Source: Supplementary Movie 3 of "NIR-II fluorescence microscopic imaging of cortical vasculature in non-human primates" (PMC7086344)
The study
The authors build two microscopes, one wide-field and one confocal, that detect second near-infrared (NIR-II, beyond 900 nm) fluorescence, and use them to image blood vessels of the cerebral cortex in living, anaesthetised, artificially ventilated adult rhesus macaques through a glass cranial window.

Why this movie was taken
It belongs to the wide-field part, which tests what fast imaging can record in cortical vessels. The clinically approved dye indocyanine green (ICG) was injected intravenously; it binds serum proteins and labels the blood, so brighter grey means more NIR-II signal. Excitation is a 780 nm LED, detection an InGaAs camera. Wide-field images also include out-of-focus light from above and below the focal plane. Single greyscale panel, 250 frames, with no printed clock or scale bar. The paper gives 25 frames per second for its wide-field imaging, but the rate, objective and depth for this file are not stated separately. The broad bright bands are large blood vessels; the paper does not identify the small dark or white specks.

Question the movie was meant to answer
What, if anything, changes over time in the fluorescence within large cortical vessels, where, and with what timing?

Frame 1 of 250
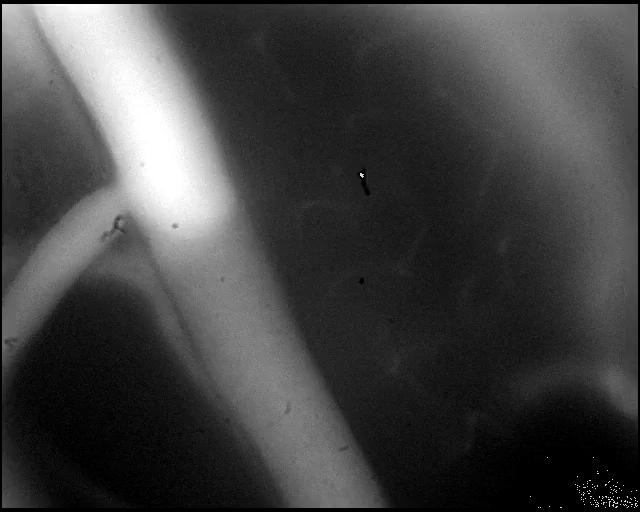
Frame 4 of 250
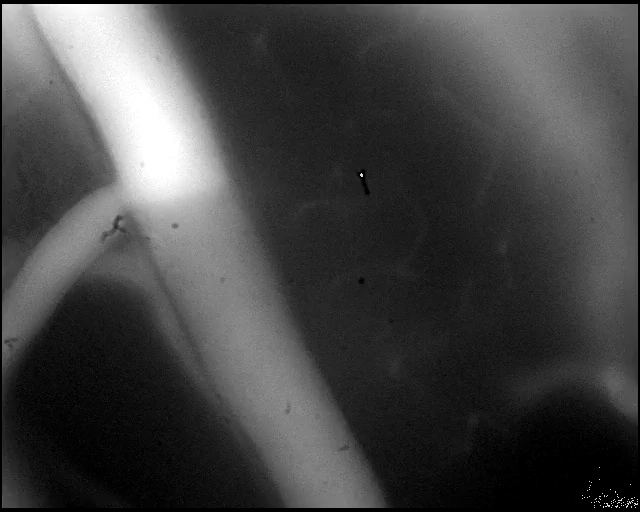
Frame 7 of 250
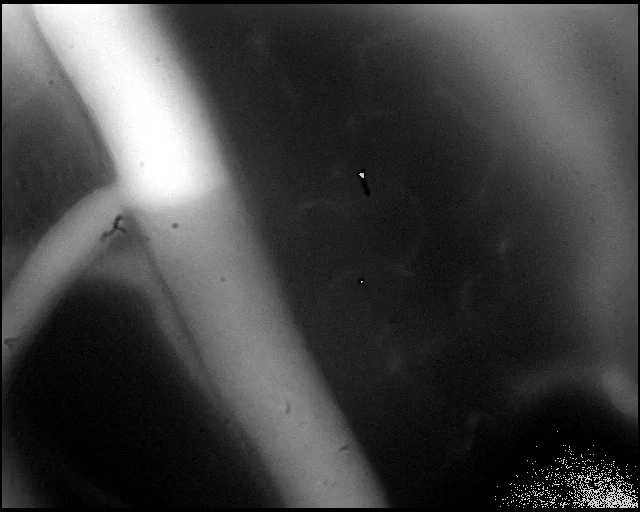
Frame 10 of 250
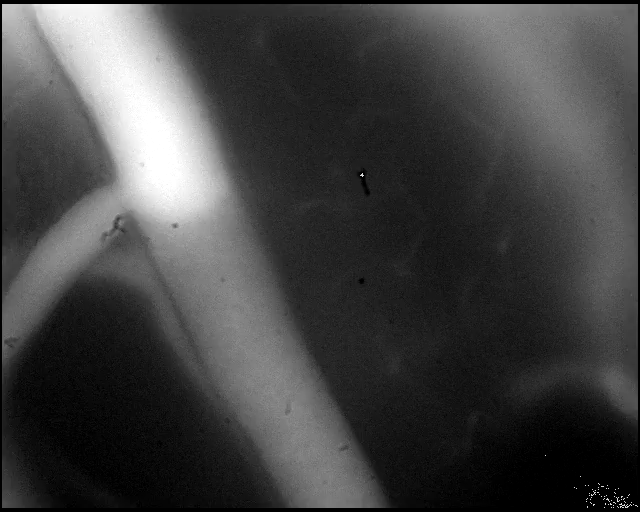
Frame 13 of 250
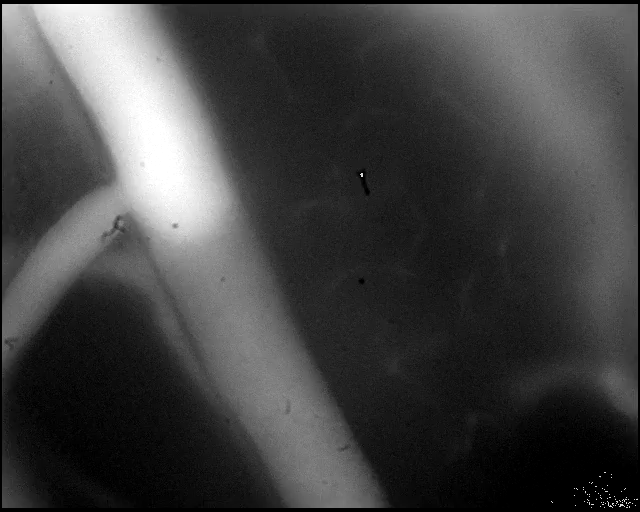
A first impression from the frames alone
A beating blood-blood boundary: two opposed streams meet at a fixed site in one large vessel and neither wins for 250 frames. The frames and kymograph show about twenty cycles of fast retreat and slower recovery, about 12.5 frames each, around one site. Earlier notes read streaks in both trunk segments that converge on it. The dye step stays sharp and neither segment changes lastingly, so blood must leave close to the boundary. A known arrangement that could do this is an anastomosis between two supply territories, where opposing pressures create a moving watershed. The fast retreat could mean that the pulse on the dye-poorer side arrives earlier or is stronger. Two venous streams converging on a hidden outlet fit too. Calling it an arterial watershed is a guess, but the boundary would then read out pressure balance from beat to beat.

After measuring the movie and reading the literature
One brain vessel limb reverses flow every heartbeat
In one macaque brain vessel, dimmer blood facing a steady bright stream surged towards it and drifted back in all 19 complete heartbeats measured, while a visible side branch is the likeliest, but not proven, way out for both.

The observation is real. A sharp bright/dim step in one large vessel beats about a fixed site for all 250 frames, with a 12.5-frame period, a 3.8-frame retreat and an 8.7-frame recovery. It is not tissue motion: trunk edges move under 1 px SD against 12 px for the boundary. The source already reports this oscillation at this very site and matches it to the 120 per minute pulse, so the beat itself is not new.

What the paper leaves out is how the blood moves. In the bright limb, texture runs toward the junction in all 9 flank lanes, at 12-38 px/frame, and its speed changes only about 10% over the beat. In the dim limb the whole column reciprocates: it moved both ways in 19 of 19 complete beats, and again in 19 of 19 in each half of the limb. It drifts away from the junction for 61% of frames, then surges toward it. Its velocity tracks the boundary with r = 0.92, against -0.06 for a background strip. The first reader's 'converging streams' is therefore wrong for most of each cycle.

Whether the dim limb delivers blood on average is less secure. The full segment gives 19 px per beat toward the junction, in 16 of 19 beats, but half-segments give 10 and 17 px, in 11 and 13 of 19. Net movement follows a slow rhythm of about 77-83 frames (permutation p 0.0005), plausibly the ventilator, for which there is no trace.

A steady bright inflow needs an outlet. The visible side branch is the best candidate: its near-flank dye layer follows the boundary one to two frames later, and the delay lengthens outward in the raw, edge-aligned and integrated analyses, but not in two of three lanes when aligned to the brightness ridge. Direct tracking there failed. The outlet is thus inferred. Overlapping vessels fail, because dim texture moves with the boundary. A sloshing, nearly closed limb remains possible at about 15%.

Vessel type is untested: arterial about 50%, venous about 38%. Fast upstroke, narrower outlet and cardiac flicker favour arteries; slow flow, weak bright-limb pulsation and the lasting dye difference favour veins. The cause of the boundary motion, pressure balance, is also untested.

Low, bidirectional flow in normal leptomeningeal anastomoses is stated knowledge (PMC9232412), and retrograde pulses have been filmed with ICG in choroidal anastomotic veins (PMC8298457). My limited searches found no beat-resolved optical recording of such a boundary in primate cortex. This is a new case of a known kind: one site, one movie. A bolus movie with ECG, ventilation traces and depth would decide outlet and vessel type.

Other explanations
1. Two venous limbs draining into a branch vein, about 38%. For: slow speed, weakly pulsatile bright limb, lasting dye difference; human cortical veins are pulsatile (PMC7214844) and anastomotic vortex veins can show retrograde pulses (PMC8298457). Against: outlet narrower than either inlet, fast upstroke. It shares the topology and differs in vessel type only.
2. A dead-end or nearly closed compliant limb sloshing, about 15%, raised because half-segments show a toward-junction net in only 11 and 13 of 19 beats. Against: full-segment drift toward the junction (16 of 19 beats), and the fast phase empties toward the junction instead of filling the limb. Which phase is systole is inferred.
3. Two overlapping vessels, under 3%. Against: dim texture moves in lock with the boundary (r 0.92).
4. Straight-through flow past a stationary optical edge, under 1%. Against: the boundary moves with the texture, and bright blood moves one way while the dim limb reverses.
5. Tissue or camera motion, under 1%. Against: trunk edges move under 1 px SD against 12 px.
Percentages for topology and for vessel type are separate questions and need not sum to 100.

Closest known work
Nearest: PMC9232412 (passages read), a review stating that flow in normal leptomeningeal anastomoses is low, intermittent and bidirectional, following slight pressure fluctuations. Same principle; left as new is only a beat-by-beat optical recording at one primate site, of unproven vessel type.
PMC7086344 (source, passages read): same movie, oscillation and period; no flow analysis.
PMC8298457 (passages read): ICG video of human choroid, pulsatile flow in vortex veins joined by anastomoses, retrograde in 14 of 76 eyes. Same dye and kind of motion; different organ, venous, diseased.
PMC10621965 (passages read): modelled mouse MCA-ACA collaterals; flow direction changes and watershed shift after occlusion, not per heartbeat.
PMC7214844 (passages read): pulsatile human cortical veins; supports the venous rival.
PMC10519592 (abstract and summary read): model of anastomoses about 100 um wide; no pulsatile boundary.
PMC7118965 (search abstract only): colliding native and ECMO streams at an aortic watershed.

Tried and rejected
Streak tracking in the branch: correlation stuck near zero shift. First dim-limb tracking with +/-25 px clipped the surges; repeated with +/-60 px. Matching streaks one cycle apart gave weak peaks of -2 to -14 px (0.06-0.14), supportive only. Centre of the bright limb is saturated. Phase fold of single bright lanes was too noisy, replaced by pooled correlations with bootstrap over beats. Branch lower wall rejected as a pulse measure because it is confounded with the dye layer and the slow sway.
Results against my reading: branch delay slope vanishes with ridge alignment in 2 of 3 lanes, and the far flank, at only 0.3 grey level, gives a meaningless slope of 0.018; delay also changes strongly across the branch, so lane tilt can mimic transport; half-segment net drift is not consistent by beat and the background control shows an estimator offset. I could not show that the pulse on the dim side arrives earlier. Ten searches, several off topic.

